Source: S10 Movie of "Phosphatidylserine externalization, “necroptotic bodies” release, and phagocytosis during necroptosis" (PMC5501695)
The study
The authors induce apoptosis or necroptosis, a caspase-independent regulated cell death that requires the protein MLKL, in several cell types. They follow phosphatidylserine (PS) on the cell surface and the permeability of the plasma membrane.

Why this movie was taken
It is one of a set of HaCaT movies (untreated, TS, TSZ, and TSZ with different inhibitors). Here HaCaT human keratinocytes receive TSZ (TNFα + SMAC mimetic + the caspase inhibitor zVAD), the necroptosis stimulus, together with necrosulfonamide (NSA), an inhibitor of MLKL; per the paper, inhibitors were added 30 min before TSZ. Annexin V-FITC (binds PS; green) and propidium iodide (PI, a cell-impermeant nucleic acid dye; red) are in the medium, overlaid on a grey transmitted-light image; the colours are inferred from the dyes. Single panel, IncuCyteZOOM, one image every 30–45 min, 16 frames. No clock or scale bar is visible in the frames supplied; the exact start time is not stated.

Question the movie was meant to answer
In cells given the necroptosis stimulus with NSA, do annexin V and PI staining appear, in how many cells, and when?

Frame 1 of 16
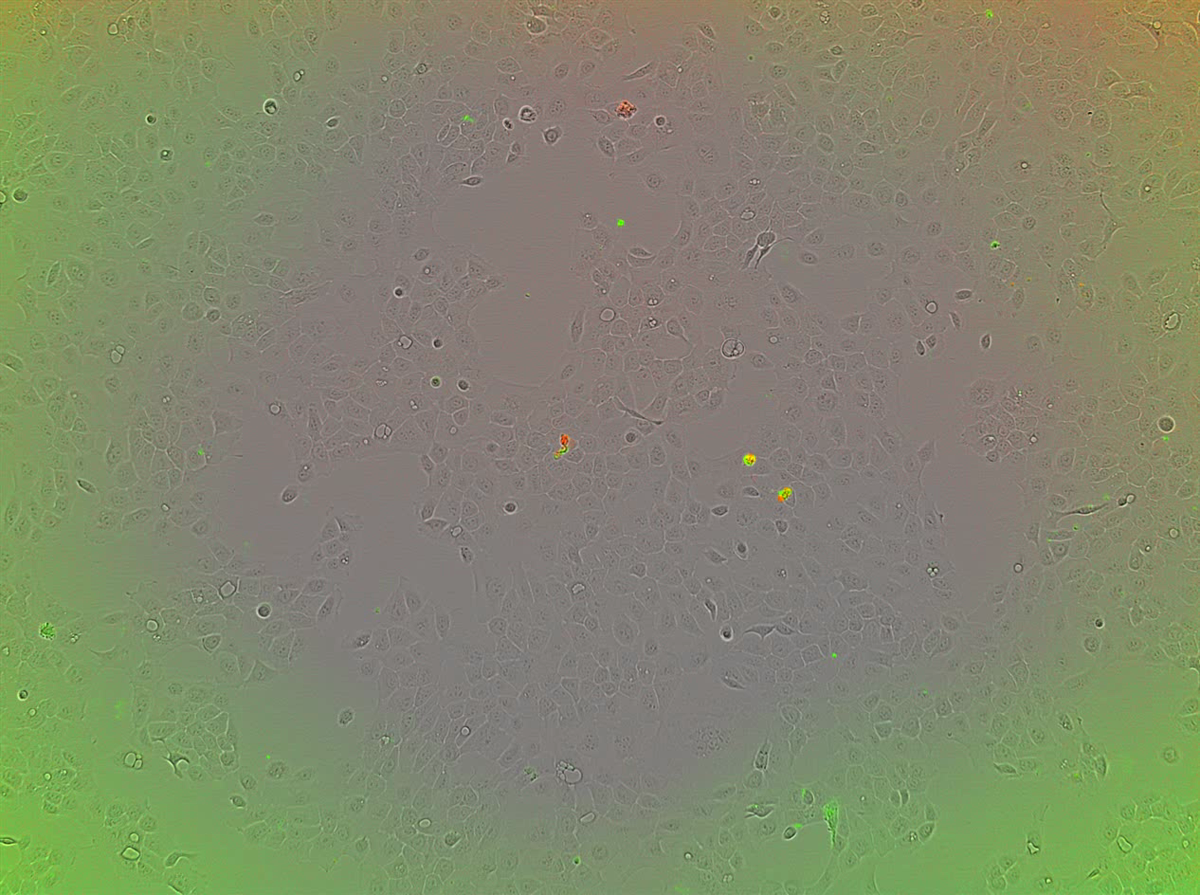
HaCaT keratinocytes grow as an adherent epithelial sheet, and each living cell keeps PS on the inner leaflet of its plasma membrane and excludes PI. TSZ turns TNF signalling toward necroptosis: TNFα engages its receptor, the SMAC mimetic depletes cIAPs so that RIPK1 can enter death complexes, and zVAD blocks caspase-8, which would otherwise drive apoptosis and restrain RIPK1 and RIPK3. From other work, RIPK3 then phosphorylates MLKL, which oligomerises and damages the plasma membrane. NSA binds human MLKL downstream of that phosphorylation, so this movie probes whether PS exposure and permeability still develop when MLKL is hindered. Annexin V alone would suggest exposed PS on an intact membrane; with PI it is ambiguous, because annexin V can also reach inner-leaflet PS through a ruptured membrane.

At this point nearly all cells appear viable: they lie flat in polygonal islands around cell-free gaps, with visible nuclei and no PI. Only about four cells or clumps carry PI, most with annexin V as well, and scattered small annexin V spots are probably debris or isolated PS-positive cells. These probably reflect background death. Some rounded cells exclude both dyes and may be mitotic or loosely attached. The broad glow at the field edges is uneven background, not PS exposure.

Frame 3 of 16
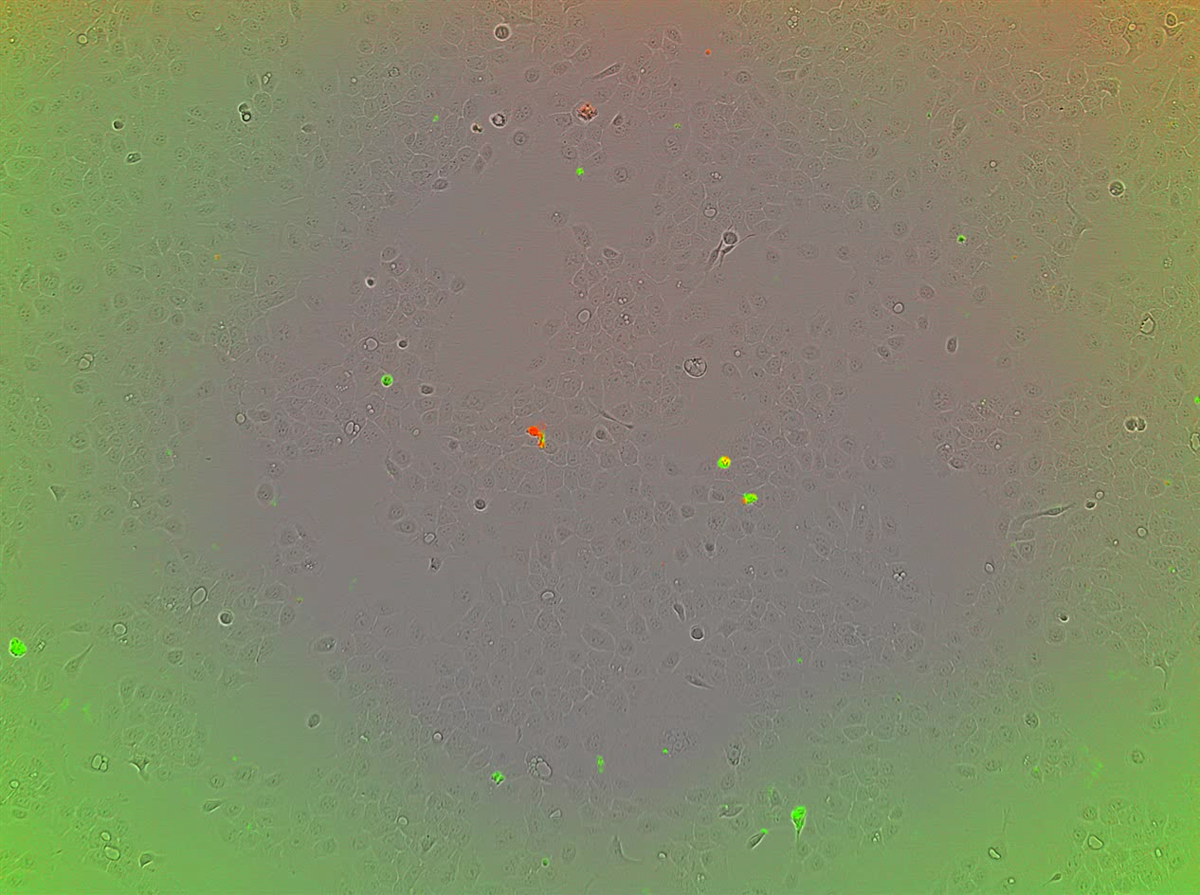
A few keratinocytes gain annexin V while the sheet as a whole stays viable. Several cells that were only faintly labelled, including a small rounded cell beside a cell-free gap and a cell near the large vacuolated one, label strongly by this frame, mostly after the second frame. A weakly labelled, elongated cell also becomes brighter and more compact. None shows clear PI, so PS has probably reached the outer leaflet while the membrane still excludes the dye. Some of the annexin V spots called debris earlier are therefore better read as cells in an early stage of PS exposure.

PI remains largely confined to the original few cells or clumps, and the surrounding cells stay flat and polygonal. That fits NSA restraining MLKL, though it may simply be too early for necroptosis. The sparse PS exposure could be background death, incomplete caspase block or residual MLKL activity, which these frames cannot separate.

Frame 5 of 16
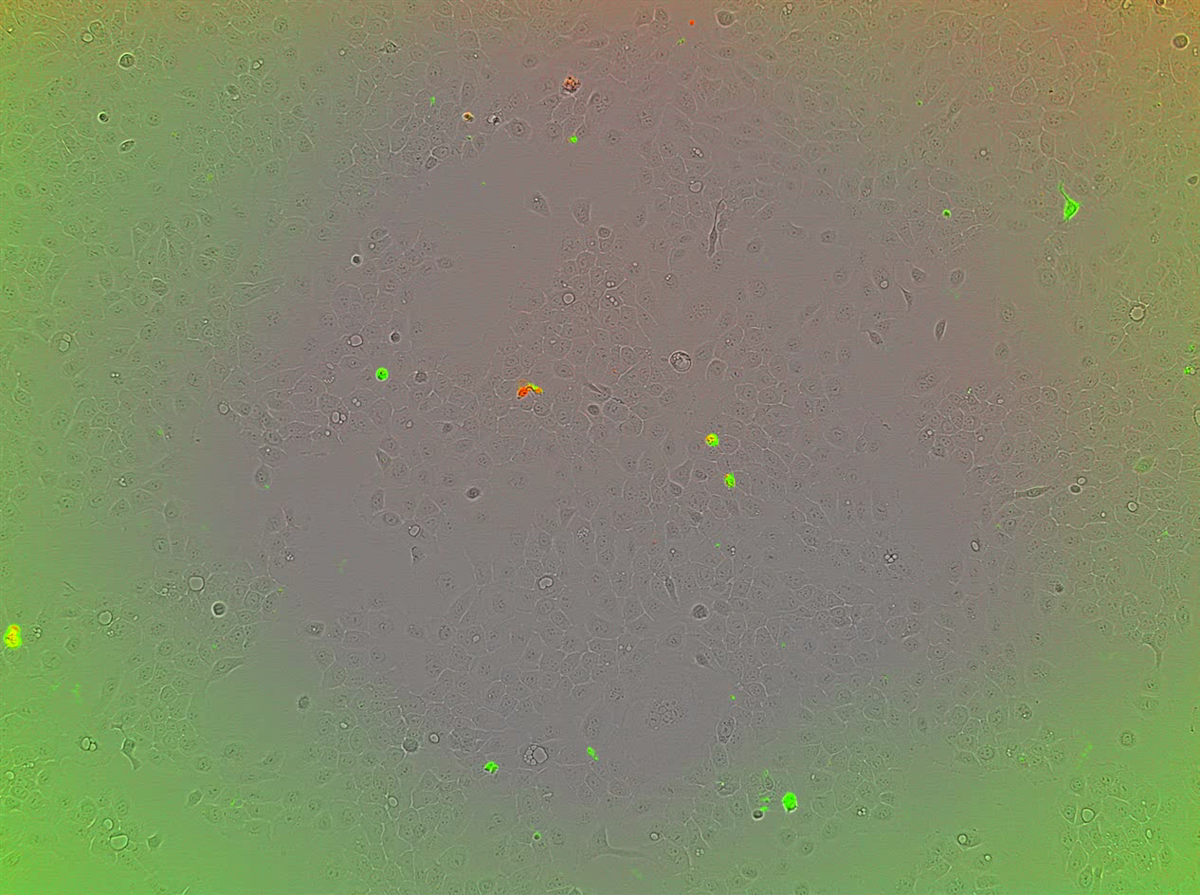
Death continues cell by cell rather than spreading through the sheet, and one keratinocyte now shows both steps in order. A cell at the field margin that bound annexin V without clear PI takes up PI by frame 4 and keeps both labels. Its PS was therefore probably exposed on an intact membrane at least one imaging interval before the membrane leaked. A small dark body near a cell-free gap also takes up PI over frames 4 and 5 but binds little annexin V; it is probably a shrunken dead cell or fragment, so it says little about the order. Another cell, still spread with thin processes, becomes strongly annexin V-positive only in the current frame, without clear PI, so PS can be exposed before a cell fully rounds up. The elongated cell noted earlier has drawn in its tail and compacted, and neither it nor the small cell beside the gap shows clear PI.

Nearly all other cells remain flat, polygonal and unlabelled. One unlabelled round cell becomes a pair, probably by mitosis. This still fits NSA restraining MLKL, but the leaking cell could reflect residual MLKL activity, secondary lysis after another form of death, or ordinary background death.

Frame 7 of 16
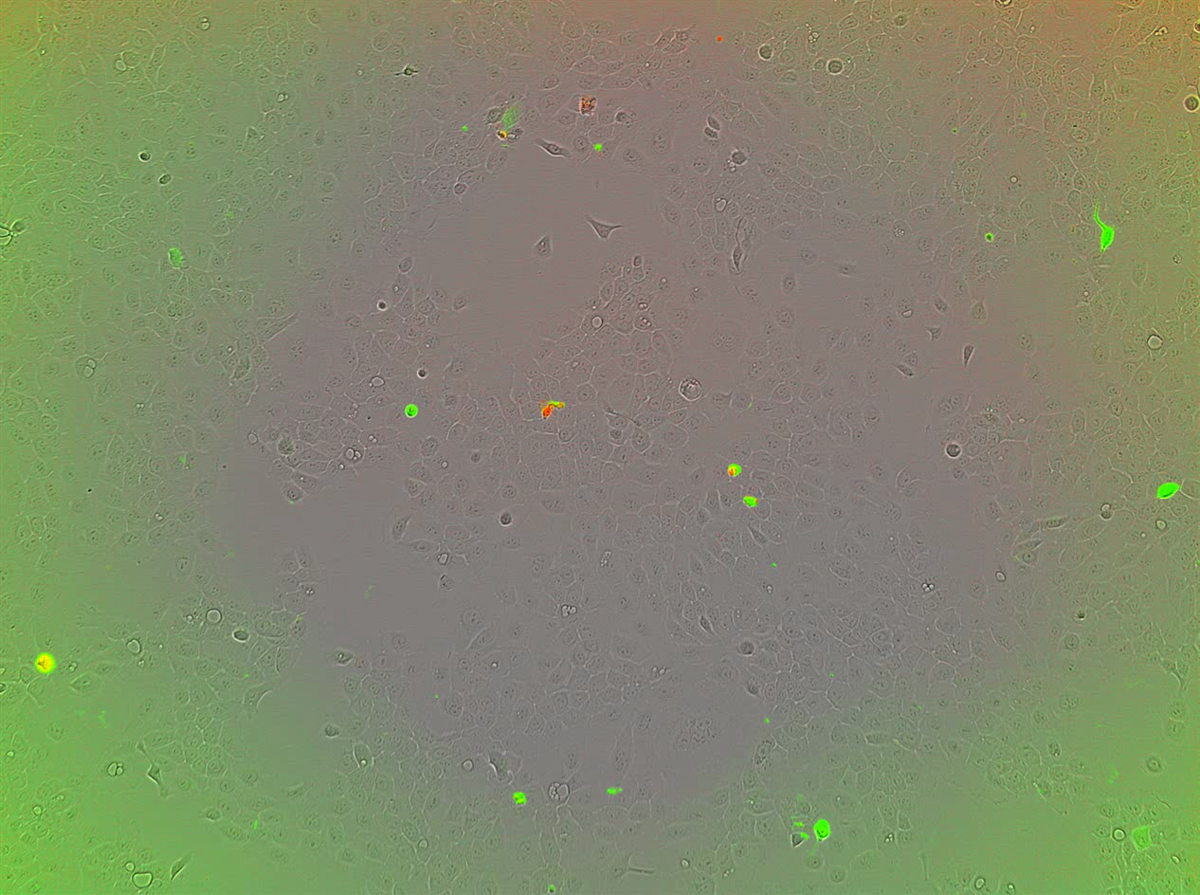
PS exposure recruits a few more keratinocytes, and in these cells it still comes before any clear membrane leak. A cell near one field margin, faintly annexin V-positive and still flat at frame 5, labels intensely by frame 6 and has contracted into a compact oval; it stays PI-negative at frame 7. PS exposure therefore began before most of its shrinkage, then rose sharply within one imaging interval. The tailed cell noted earlier has drawn its body together while keeping its process, also without clear PI. Three other cells or patches, one beside the small dark PI-positive body near the gap, now show weak annexin V and may be at the same early stage.

PI remains confined to roughly the same few cells or clumps, and most of the sheet is flat and unlabelled. One cell rounds up without either dye, perhaps for mitosis. NSA limiting MLKL's damage would fit so little leakage, but slow apoptosis escaping zVAD would look similar. Untreated HaCaT cells in the companion movie also show about a dozen strongly annexin V-positive cells at this frame, so ordinary background death could account for these.

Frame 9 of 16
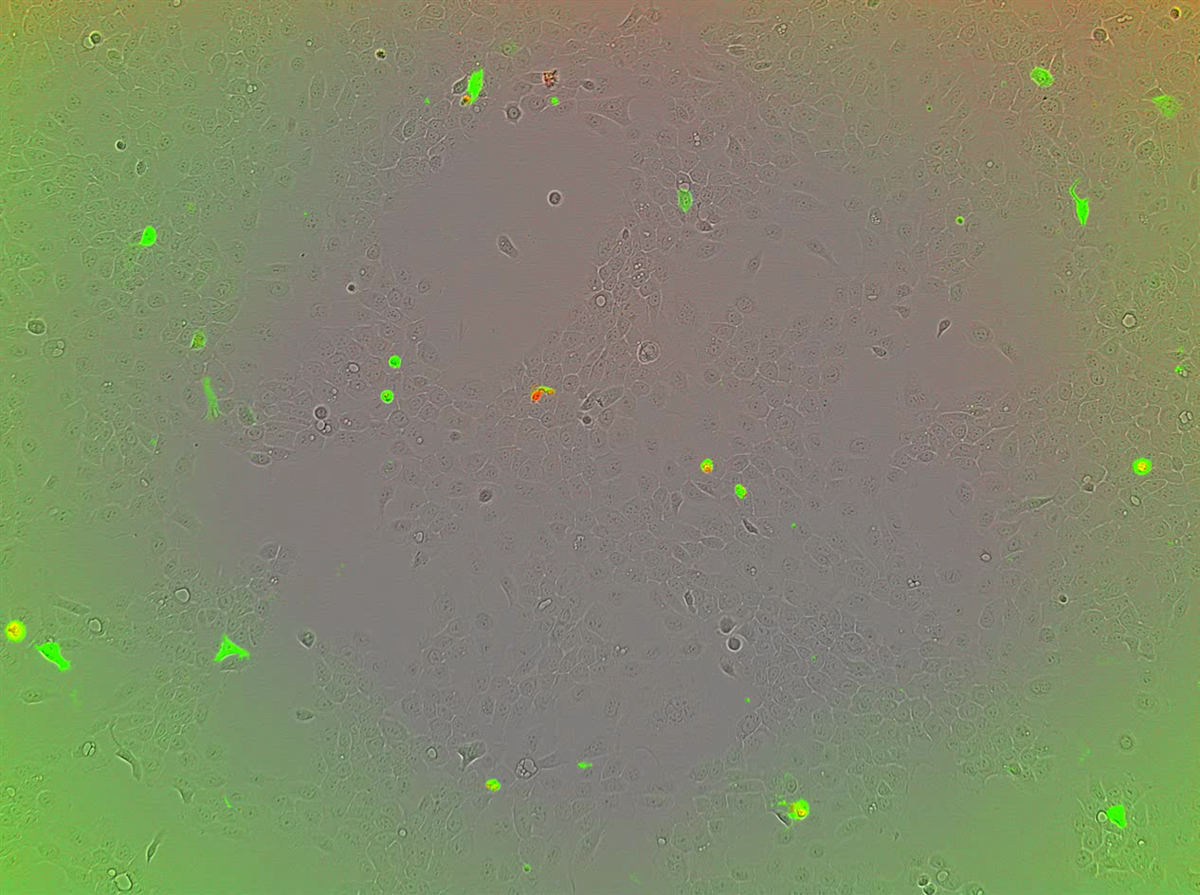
PS exposure is now recruiting keratinocytes faster: strongly annexin V-positive cells roughly double, from about ten at frame 7 to about twenty. All three weakly annexin V-positive cells or patches from frame 7, including the one beside the small PI-positive body near the gap, become strongly labelled, which supports reading them as an early stage. Several previously unlabelled cells join them. A triangular cell in the sheet goes from unlabelled to faint to bright over two intervals while still spread, so PS appears before rounding. A small round cell that excluded both dyes also becomes annexin V-positive, so not every such cell was mitotic.

Membrane failure follows in a few cells. The compact oval cell that labelled intensely at frame 6 is now round and PI-positive, about three imaging intervals later. The once elongated cell, annexin V-positive since the first frame, gains PI only now, and the cell near the large vacuolated one has a weaker PI signal.

Most of the sheet remains flat and unlabelled. The rise does not by itself point to TSZ, because untreated HaCaT cells in the companion movie reach about the same number over the same frames, whereas TSZ without NSA gives roughly nine times as many. Background death is therefore the simplest source of these cells, with residual MLKL activity or caspase escape still possible in individual ones.

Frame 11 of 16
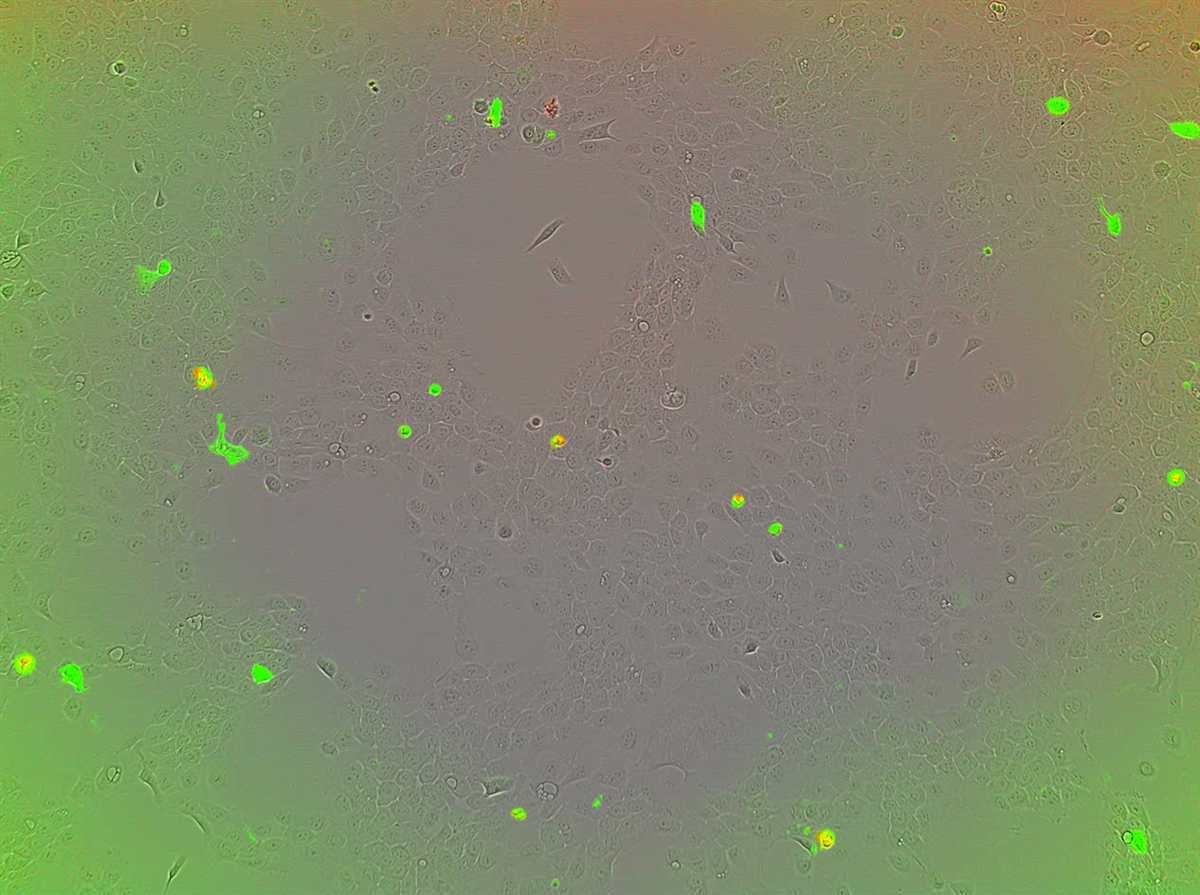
PS-exposing keratinocytes are moving toward collapse, but only one newly reaches clear membrane failure. A cell in the sheet that was weakly annexin V-positive at frame 9 becomes bright and patchy by frame 10, then strongly PI-positive by frame 11. It already carried a faint PI tint while its annexin V was weak, so a slight leak and PS exposure began too close together to order, and the abrupt rise probably marks full rupture. Of the two small round annexin V-positive cells, one has only a faint central PI spot and the other none, so the interval before rupture varies widely. The triangular cell draws in its corners and compacts, and a faintly labelled cell near the margin brightens and contracts, repeating the order of PS exposure before shrinkage.

New annexin V appears mainly in two spread areas touching already labelled cells. These may be neighbours or parts of the same cells, so they do not establish spread of death, and recruitment has not clearly accelerated further.

Most of the sheet stays flat and unlabelled, and a lone cell in the gap crawls and changes shape without either dye. The variable course could reflect partial MLKL inhibition, apoptosis escaping zVAD, or background death, which in untreated cells also gives annexin V-positive cells that gain PI later.

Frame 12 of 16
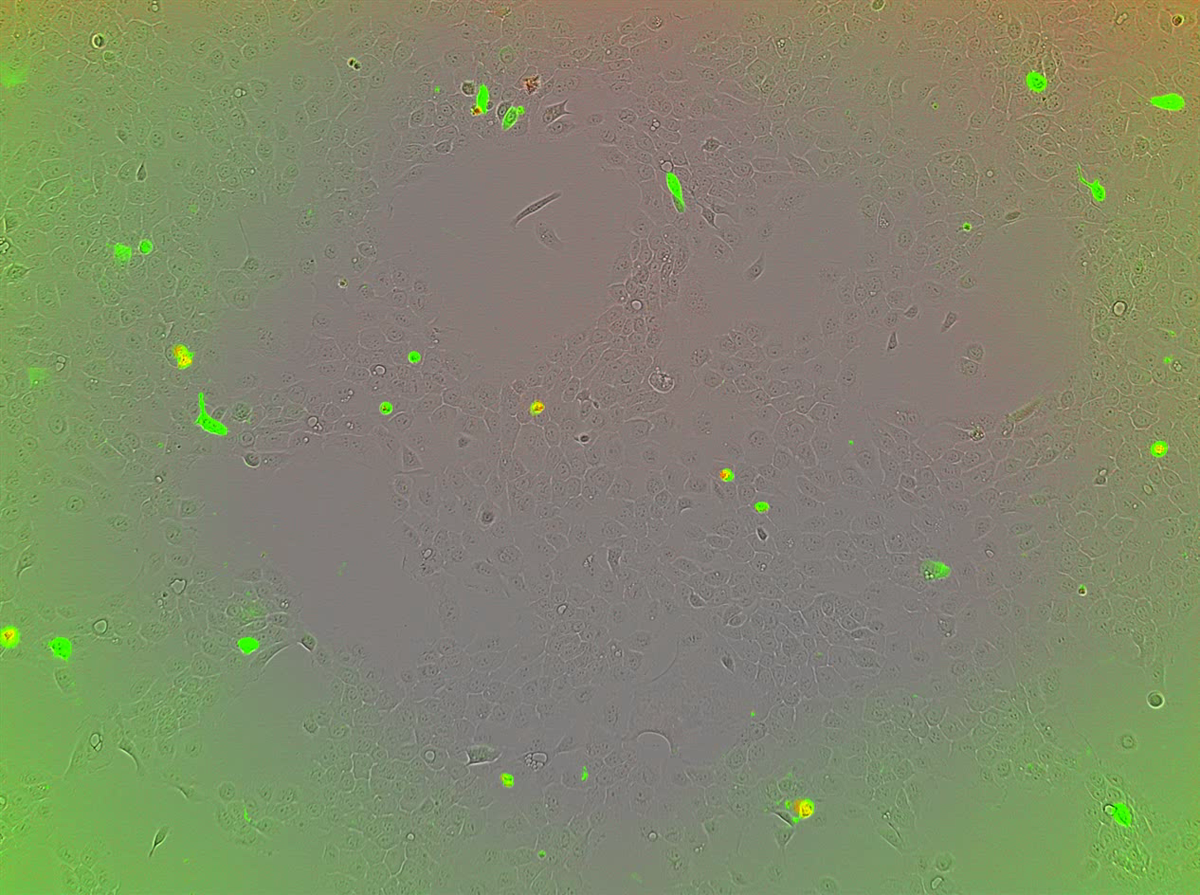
PS exposure is recruiting more keratinocytes while earlier ones contract, and no cell clearly becomes newly PI-positive over this interval. Faint annexin V appears over three previously unlabelled spread areas near one margin, resembling the weak stage that has often preceded strong labelling. A barely labelled patch in the sheet strengthens, and annexin V now outlines a cell near the small dark PI-positive body.

The contact areas from frame 11 are partly resolved: one separates into two bodies, probably neighbouring cells, while the other draws together into a smooth, tailed body, consistent with one collapsing cell. Several bright cells also lose corners or processes, probably as their cytoskeleton and adhesions give way.

One small round annexin V-positive cell still excludes PI and the other has only its faint central spot, so contraction does not immediately cause rupture. Most of the sheet remains flat and unlabelled. Contraction with delayed leakage would fit NSA slowing MLKL's membrane damage or apoptosis escaping zVAD, but untreated cells die in the same way, so it does not identify the pathway.

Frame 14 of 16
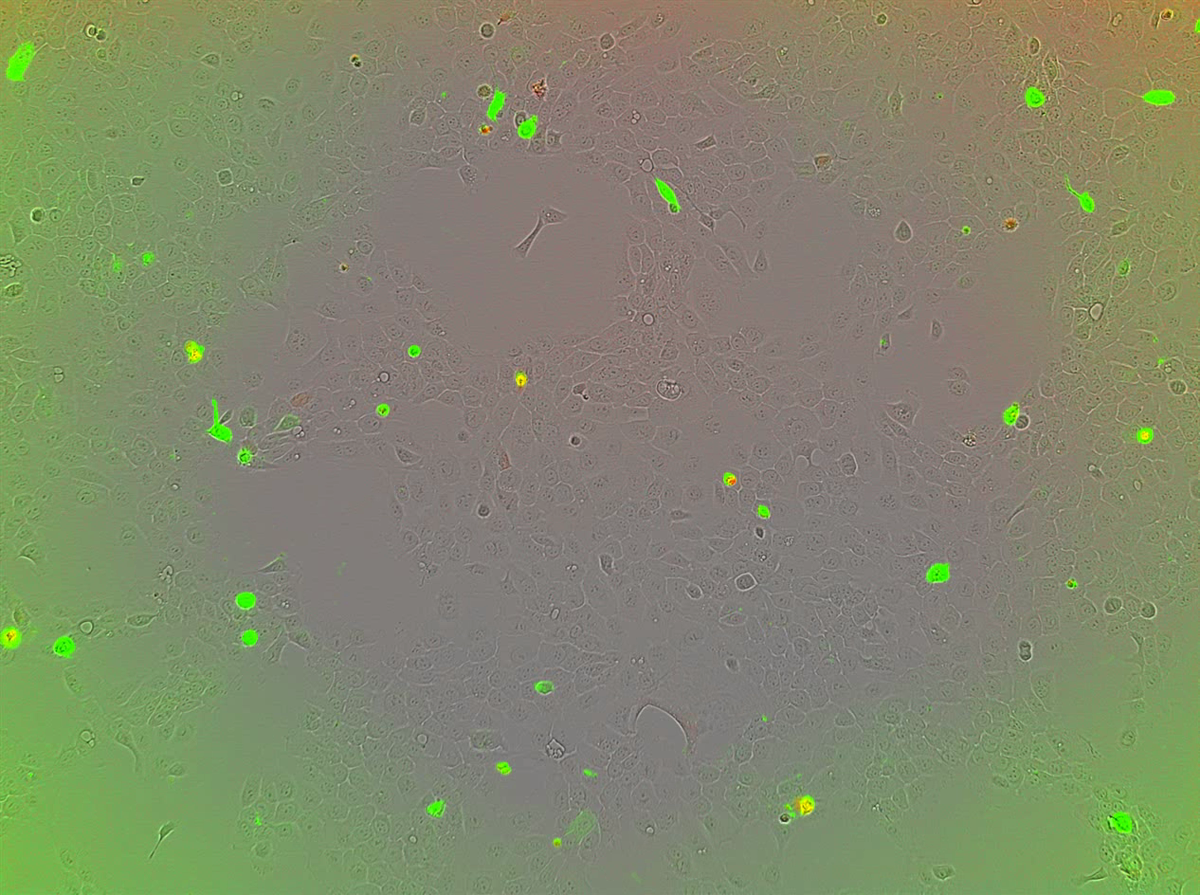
PS exposure keeps recruiting keratinocytes, and a second pattern appears beside it: PI with little annexin V. Two cells with weak annexin V at frame 12, one at a field margin and one beside a gap, label strongly; the second rounds up by frame 13, while the first is still spread when bright. An elongated cell goes from essentially unlabelled to bright within one interval, and a rounded, dye-excluding cell becomes speckled, then bright, so rounding can also precede PS exposure.

Not every cell progresses. A third patch that was faint at frame 12 fades, and two neighbouring annexin V-positive cells dim over both intervals while others stay intense. They may be shedding PS-rich membrane, re-internalising PS, or being cleared by neighbours; in other work, cells exposing PS during necroptosis could still be rescued by NSA [PMC6551822]. Detachment or a focus shift is also possible.

One of the small round annexin V-positive cells still excludes PI. One small dark cell shows PI from frame 13 with little annexin V, and by frame 14 a few cells, two of them clearly flat, gain a faint PI tint. These may be leaking without much detectable PS. NSA slowing MLKL's damage, apoptosis escaping zVAD and background death all remain possible.

